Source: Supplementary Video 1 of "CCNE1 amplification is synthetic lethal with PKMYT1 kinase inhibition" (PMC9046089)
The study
The authors ask how human cells with extra cyclin E (CCNE1) respond to loss or inhibition of PKMYT1, a kinase that restrains CDK1. They compare parental and cyclin E-overexpressing cells, with or without the PKMYT1 inhibitor RP-6306.

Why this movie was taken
It shows the parental ("WT", no added CCNE1) FT282-hTERT TP53 R175H human fallopian tube cells, without inhibitor (the text says controls received DMSO; the caption names no treatment). All cells express a TagRFP-tagged chromobody that binds PCNA, a DNA replication protein; its signal pattern is used to judge cell cycle stage and nuclear envelope state. Single greyscale panel, widefield, deconvolved maximum projections of 7 planes 2 µm apart, one frame every 10 min for 23 h. Acquired at 0.330 µm per pixel; the movie may be rescaled. No clock or scale bar is visible in the two frames checked. Cells were then fixed, stained for γH2AX (DNA damage marker) and re-imaged at the same position; that image is appended as the final frame, so it is a different signal.

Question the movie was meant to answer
How do these control cells move through the cell cycle and division over 23 h, and what is their γH2AX signal at the end?

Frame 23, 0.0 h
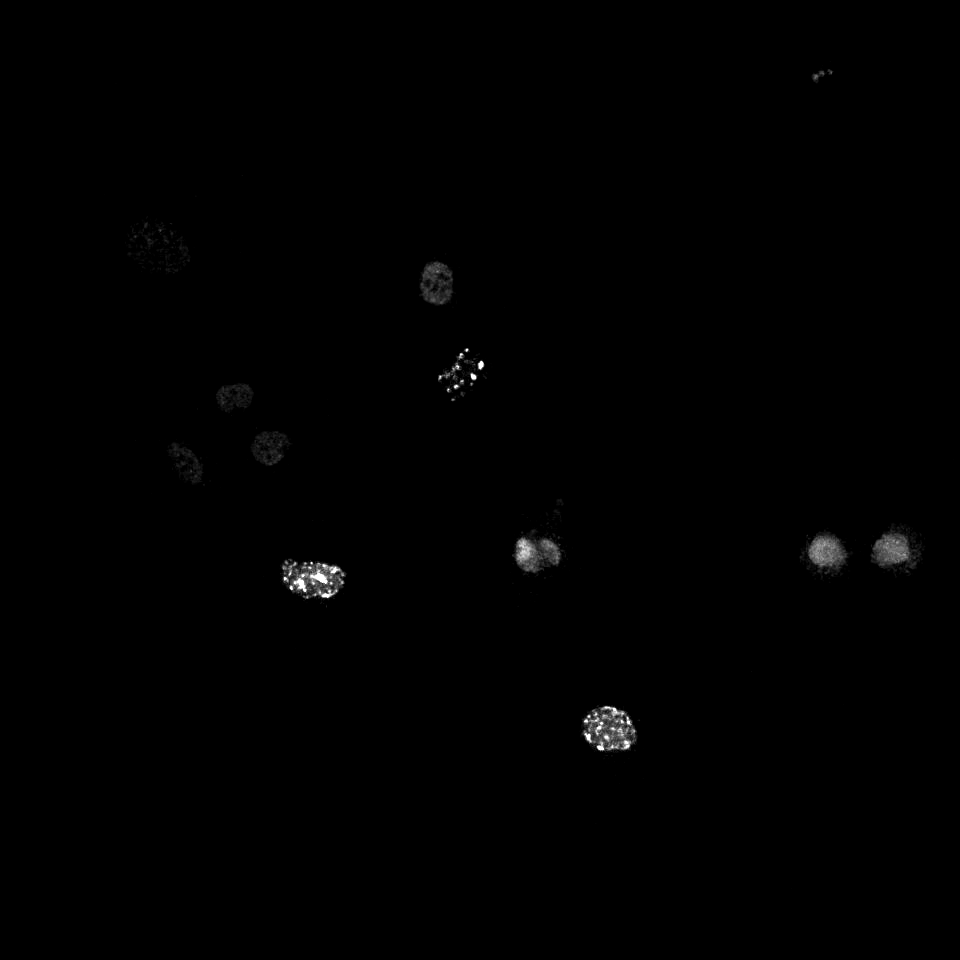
These fallopian tube epithelial cells are unsynchronised, with different nuclei caught at different points of the cell cycle. The chromobody reports endogenous PCNA, the sliding clamp that holds DNA polymerases on the template. PCNA is diffuse in G1 and G2 nuclei, gathers into foci where DNA is being copied in S phase, and spreads through the cell when the nuclear envelope breaks down at mitosis (same reading in HeLa, PMC3447815). Normally, PKMYT1 and WEE1 keep CDK1 inhibited by phosphorylation until replication is finished, so cells do not enter mitosis with half-copied DNA. Excess cyclin E causes replication stress and is thought to make cells lean harder on this brake. Mutant p53 weakens the G1 checkpoint, but these control cells have no added cyclin E, so they set the baseline. Frames are 10 min apart; durations given here count frames, so they are about 15% shorter than differences between the time labels.

At least three nuclei are replicating now. Two carry many foci, with larger clusters inside or along the rim, suggesting mid-to-late S; a third has a few large, discrete foci, typical of late-replicating heterochromatin. One nucleus above it has even PCNA with dark nucleoli and lost its last foci about 1 h ago, so it is in G2. Two small neighbouring nuclei are also even, G1 or G2. The separated pair of compact nuclei are daughters: their mother filled with PCNA, elongated and split within the last 30 min. The touching pair was a single bean-shaped nucleus one frame earlier, so it is probably one nucleus folding as its cell rounds up.

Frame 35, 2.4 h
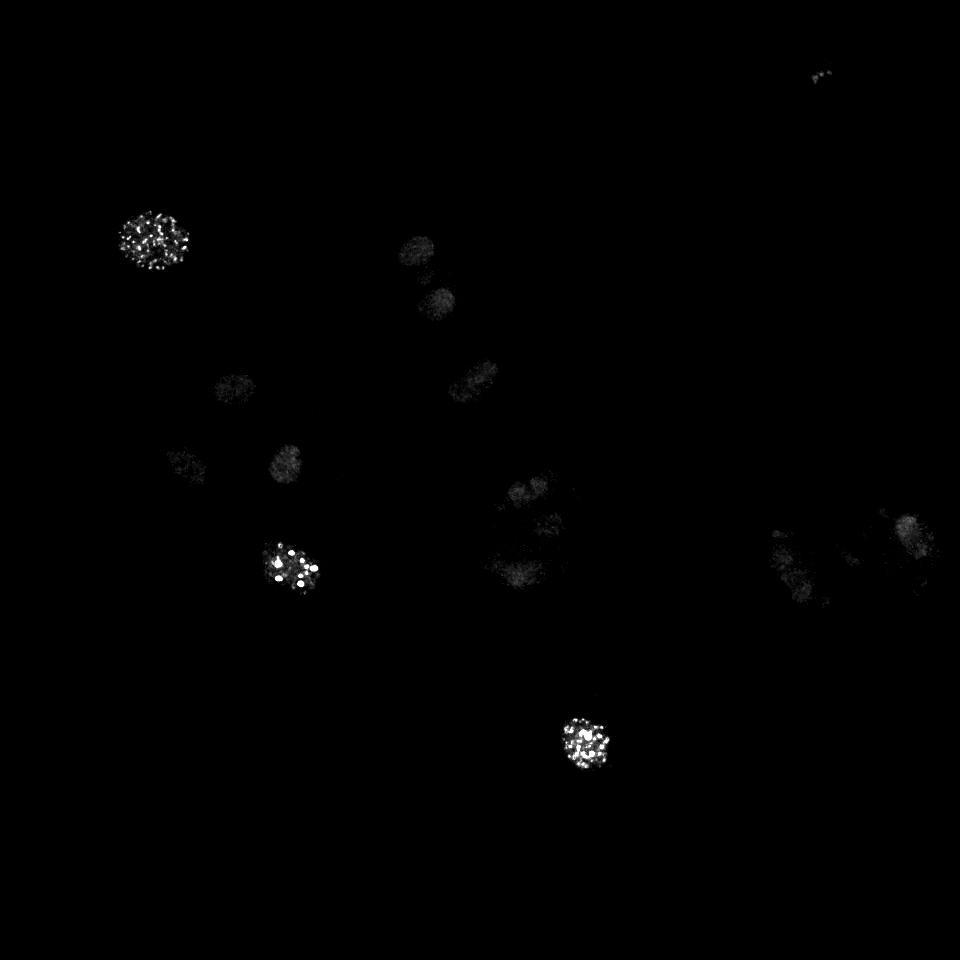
These cells are passing through successive cell cycle stages, and one completes the order the PKMYT1/WEE1 brake protects: replication first, then mitosis. The G2 nucleus with dark nucleoli breaks down its envelope at 2.0 h, when PCNA fills a rounded cell, and two daughter nuclei are visible by 2.4 h. It spent about 2.5 h in G2.

The nucleus with a few large foci loses them one by one until PCNA is even, at about 1.6 h, so it has finished S and entered G2. Two other S-phase nuclei concentrate PCNA into fewer, larger foci as replication shifts to late domains. Near the edge, a large, very faint nucleus forms many fine foci from about 0.2 h and brightens steadily: it is entering S, and the chromobody may be stabilised by binding PCNA.

The folded nucleus also enters mitosis. PCNA fills one round cell at 0.2 to 0.4 h, which cleaves at 0.6 h into two bodies; these come back together, then separate as dim, irregular nuclei by about 2 h. The earlier daughters likewise re-form lobed nuclei with small satellites. Missegregation probably explains the irregular shapes, tolerated by mutant p53, but chromosomes are unlabelled. Faint rings of PCNA patches around both pairs are probably blebs and cytoplasm of cells spreading again after division.

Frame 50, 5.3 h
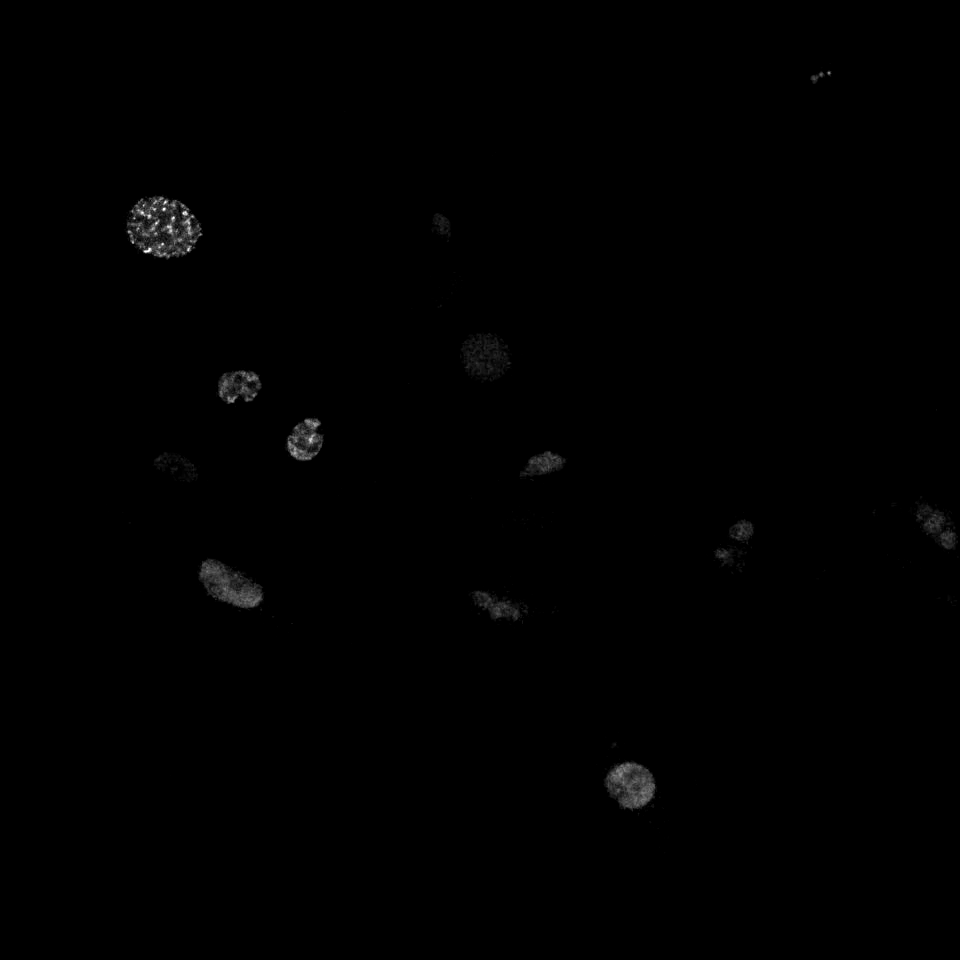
Replication is starting in some cells and finishing in others. The two late-S nuclei lose their last large foci and PCNA becomes even, by 3.3 h in one and about 4.7 h in the other. Clamps are probably unloaded as the last heterochromatic domains finish copying. Both nuclei remain intact in G2 at 5.3 h, as expected if CDK1 is still restrained.

Two small neighbouring nuclei show that their earlier even PCNA meant G1: both are even at 3.3 h and carry foci by 3.9 h. Such close S entry suggests they are sisters. Meanwhile, the large edge nucleus is still replicating.

The elongated nucleus that lost its foci at 1.6 h now enters mitosis. It stays even until about 4.7 h, compacts at 4.9 h and becomes a larger, round, even haze at 5.1 to 5.3 h, as expected when the envelope breaks down and PCNA fills a rounded cell. It spent about 3 h in G2, so here too replication ended well before mitosis.

The misshapen pairs stay lobed and lack foci, consistent with G1 after faulty divisions. The pair born at 2.4 h dims further while the S-entering nuclei brighten, arguing against simple bleaching.

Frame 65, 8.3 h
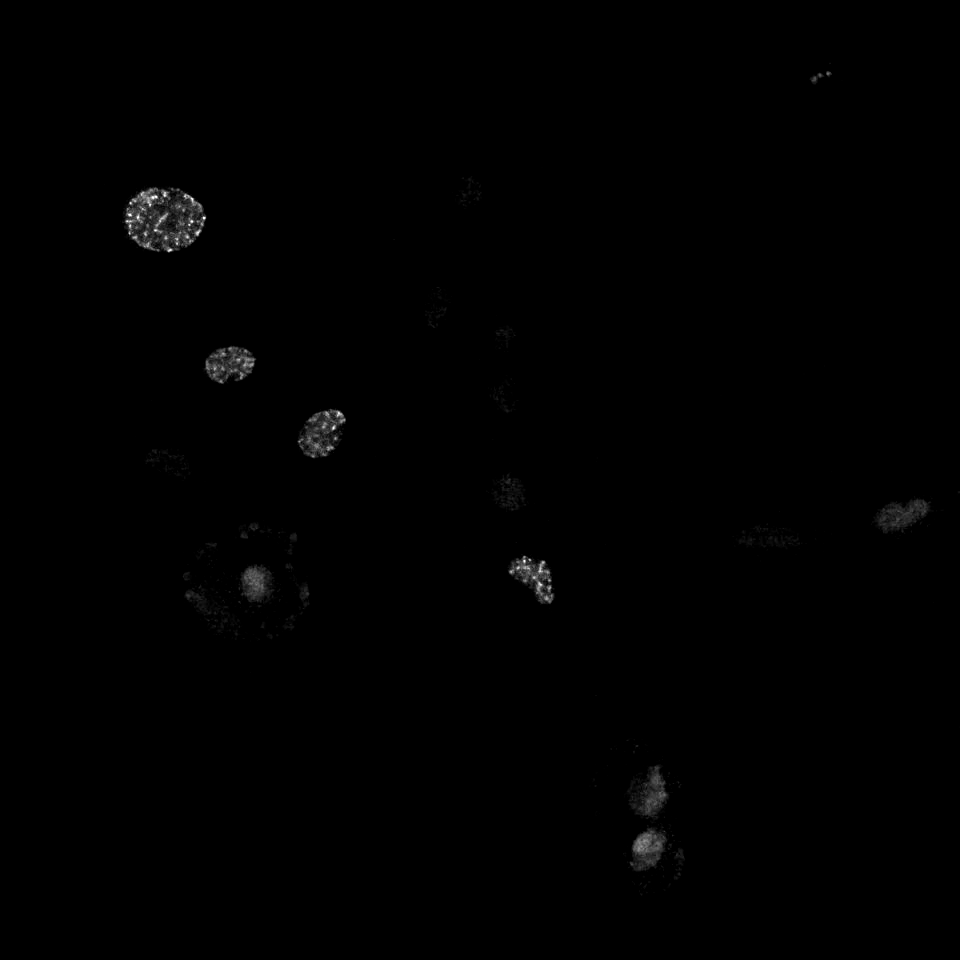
Both cells that had finished replication now enter mitosis, after roughly 2 to 3 h in G2, so CDK1 was released well after copying ended. One nucleus gives way to even, cell-wide PCNA by 6.9 h and the other by 7.3 h, but the outcomes differ. The later cell cleaves into two similar bodies at 7.7 h, which lie close together and look uneven by 8.3 h. The earlier one elongates with a waist at 7.3 h, so it reaches anaphase, then shows one compact central body ringed by PCNA-filled blebs at 7.7 to 8.3 h. Failed cleavage or early death could explain this, but fainter rings also surrounded other cells spreading after division, so blebs alone do not show death.

The 5.3 h mitosis has ended: two faint bodies replace the haze by 7.3 h.

One daughter of the cell that divided at the start, a lobed nucleus, gains foci between 6.3 and 6.7 h, so it starts S after about 5 h in G1 despite its abnormal shape, as weakened p53 control might allow. It briefly compacts at 7.9 h, then re-expands with foci, so this was not lasting collapse. Its probable sister, the faint oval nucleus just above, stays focus-free.

The small sisters enlarge while replicating. The large edge nucleus now has foci along its rim and inside, fitting mid-S.

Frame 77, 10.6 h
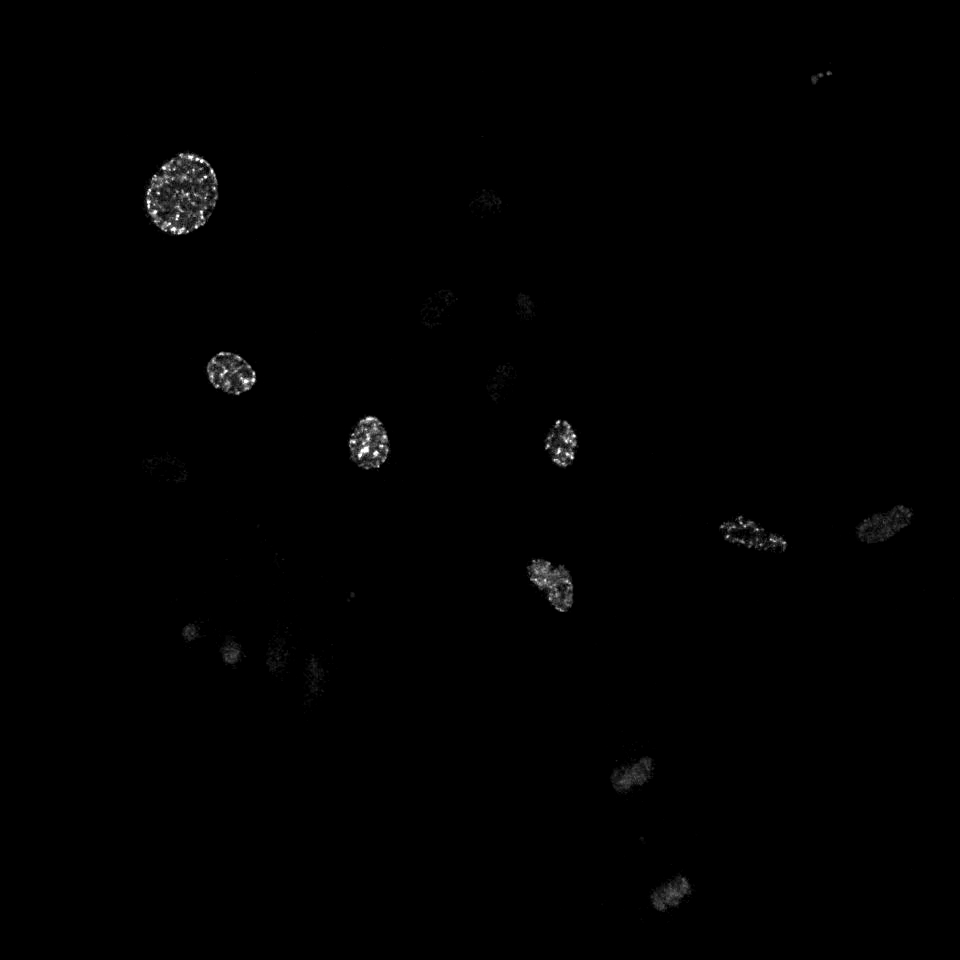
Two more cells leave G1 and start replicating, about an hour apart. The faint nucleus above the lobed one shows its first foci by 9.0 h and keeps brightening; it is probably the lobed nucleus's sister, entering S about 2 h after it. An elongated nucleus farther right goes from dim and even to many foci between 9.8 and 10.2 h, probably about 9 h after its birth in the division just before the first note. Brightness rising with foci again fits chromobody stabilised by PCNA, though that is inferred.

The small sisters, now about 6 h into S, concentrate PCNA into rim foci and larger internal clusters, as expected when replication moves to heterochromatin. The large edge nucleus stays in a mid-S-like pattern. The lobed nucleus compacts again, then re-expands with finer, dimmer foci by 10.6 h. It is only about 3.5 h into S, so this more likely reflects the nucleus flattening than replication ending.

The mitotic cell with two uneven bodies resolves into two similar, separated nuclei by 9.8 h. Transient unevenness was therefore weak evidence for missegregation, since tall rounded cells may extend beyond the imaged planes. The blebbed cell's central body fades and small, faint bodies remain around its periphery: fragmentation or an abnormal division remains possible.

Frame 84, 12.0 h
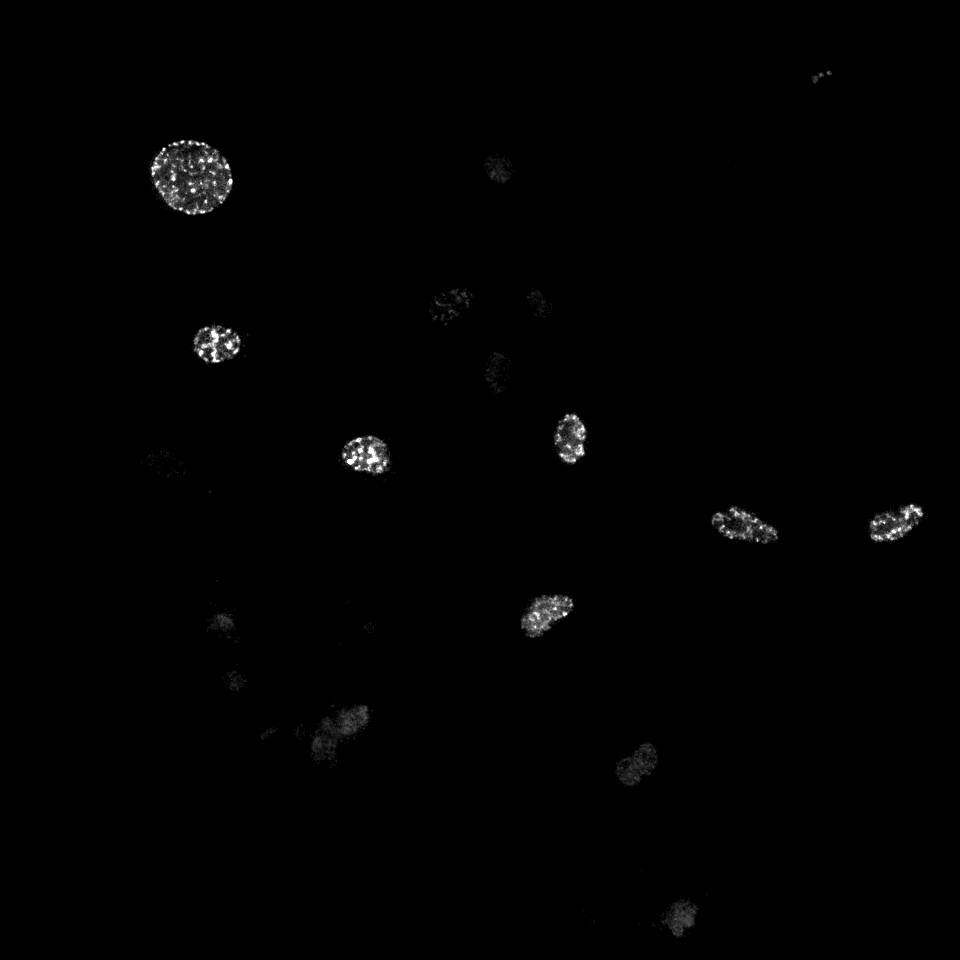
More cells are now replicating than dividing. The rightmost elongated nucleus leaves G1: its PCNA is even at 10.6 h, forms foci by about 10.8 to 11.0 h, then brightens strongly. It starts S only about 40 min after its elongated neighbour, and the two are probably sisters, both traceable to the separated pair seen at 0.0 h. Their G1 therefore lasted about 9 h. A faint nucleus farther up, one of the pair born at 2.4 h, shows fine foci at 12.0 h and may be just starting S.

The small sisters, about 7 h into S, now gather PCNA into fewer, larger, brighter clusters, as expected as replication moves into late heterochromatic domains. Even so, neither has gone even, so copying continues. The large edge nucleus also shows more separate foci and a beaded rim, fitting progress beyond mid-S.

The lobed nucleus regains brighter, coarser foci by 12.0 h and is still replicating. Faint, diffuse bodies left by the blebbed cell shift and fluctuate, with no clear new mitosis.

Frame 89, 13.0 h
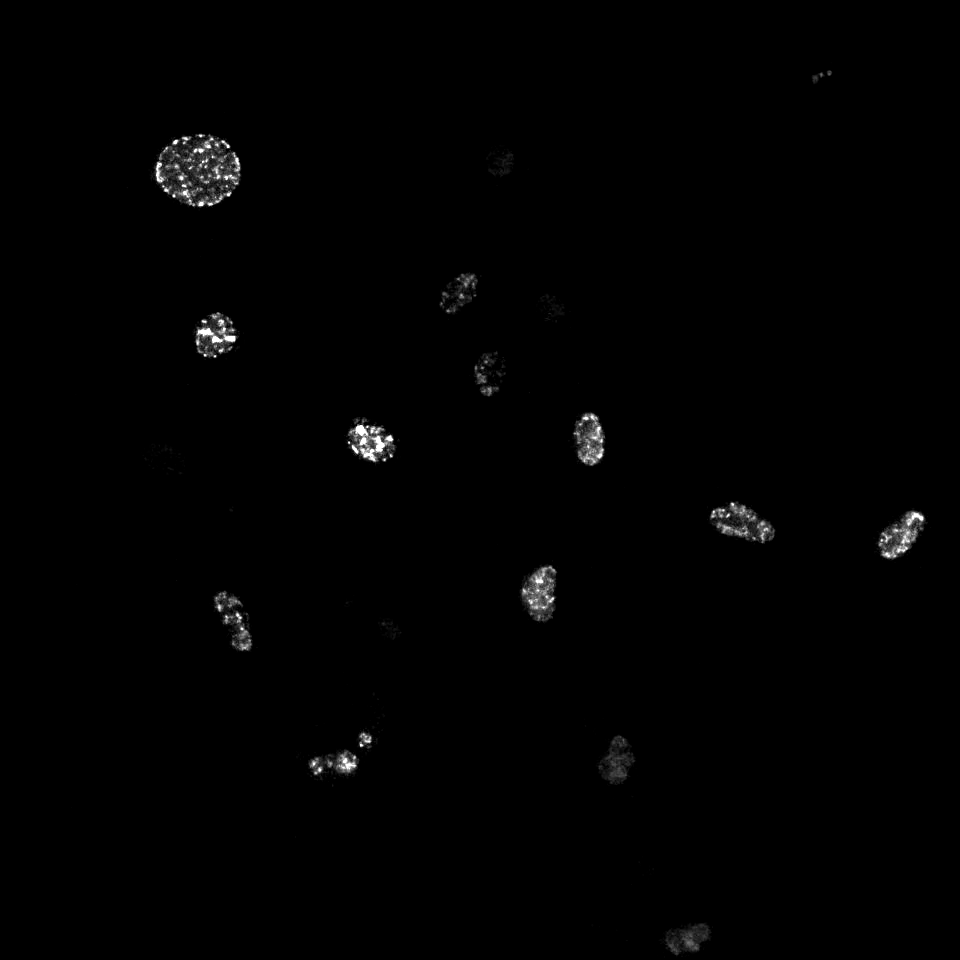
Another wave of cells starts S phase, and misshapen nuclei are among them. The faint elongated nucleus high in the field strengthens its foci, confirming S entry. The dim nucleus just below it, a daughter of the 5.3 h mitosis, acquires foci by about 12.4 h, after nearly 6 h in G1. In the lower left, two faint patches become one string of lobes whose foci appear together at 12.2 to 12.4 h. Shared cytoplasmic CDK2 activity would explain lobes of one cell firing origins in step, so these bodies were probably G1 chromatin, not debris.

Farther down, a diffuse multipart body becomes three compact, spotted bodies between 12.6 and 13.0 h. Both it and the string formed from pieces left around the blebbed cell, so that cell most likely divided abnormally rather than died. Foci appearing within half an hour of those in the string favour S entry in a fragmented nucleus, although its compaction could also be early apoptosis. The two lobed nuclei from the other mitosis at about 7.3 h remain dim and free of foci.

The small sisters, about 8 h into S, keep large PCNA clusters, so their late domains are still being copied. No clear mitosis occurs.

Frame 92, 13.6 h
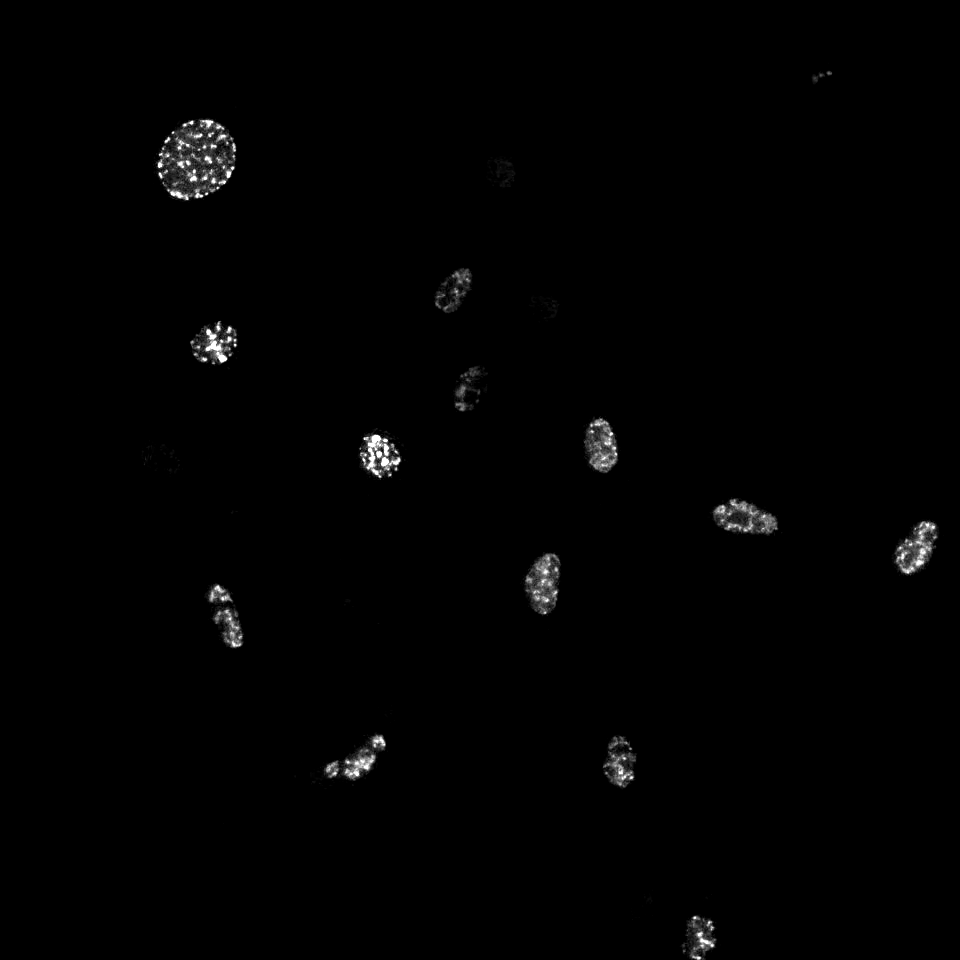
The last two lobed nuclei in the lower part of the field leave G1 and start replicating. Both have dim, nearly even PCNA at 13.0 h. One carries foci by 13.2 h; the other has weak texture then and clear foci by 13.4 h, and both brighten. The switch takes only 10 to 20 minutes, as expected when CDK2 and DDK fire many origins and clamps load at new forks. They are sisters, born when a cell cleaved at 7.7 h, so both spent just under 5 h in G1, and their irregular shape did not prevent S entry.

The three-part body regroups into a chain of lobes that keep their foci. This argues against apoptosis and favours replication in a fragmented or multilobed nucleus.

The small sisters, about 8.5 h into S, still hold large clusters; in one these resolve into rounded, separate foci, fitting late domains being copied. The large edge nucleus now shows fewer, more discrete foci and a beaded rim, so it is moving into later S after more than 11 h of replication. Its size and slow S might reflect extra DNA content. No mitosis occurs.

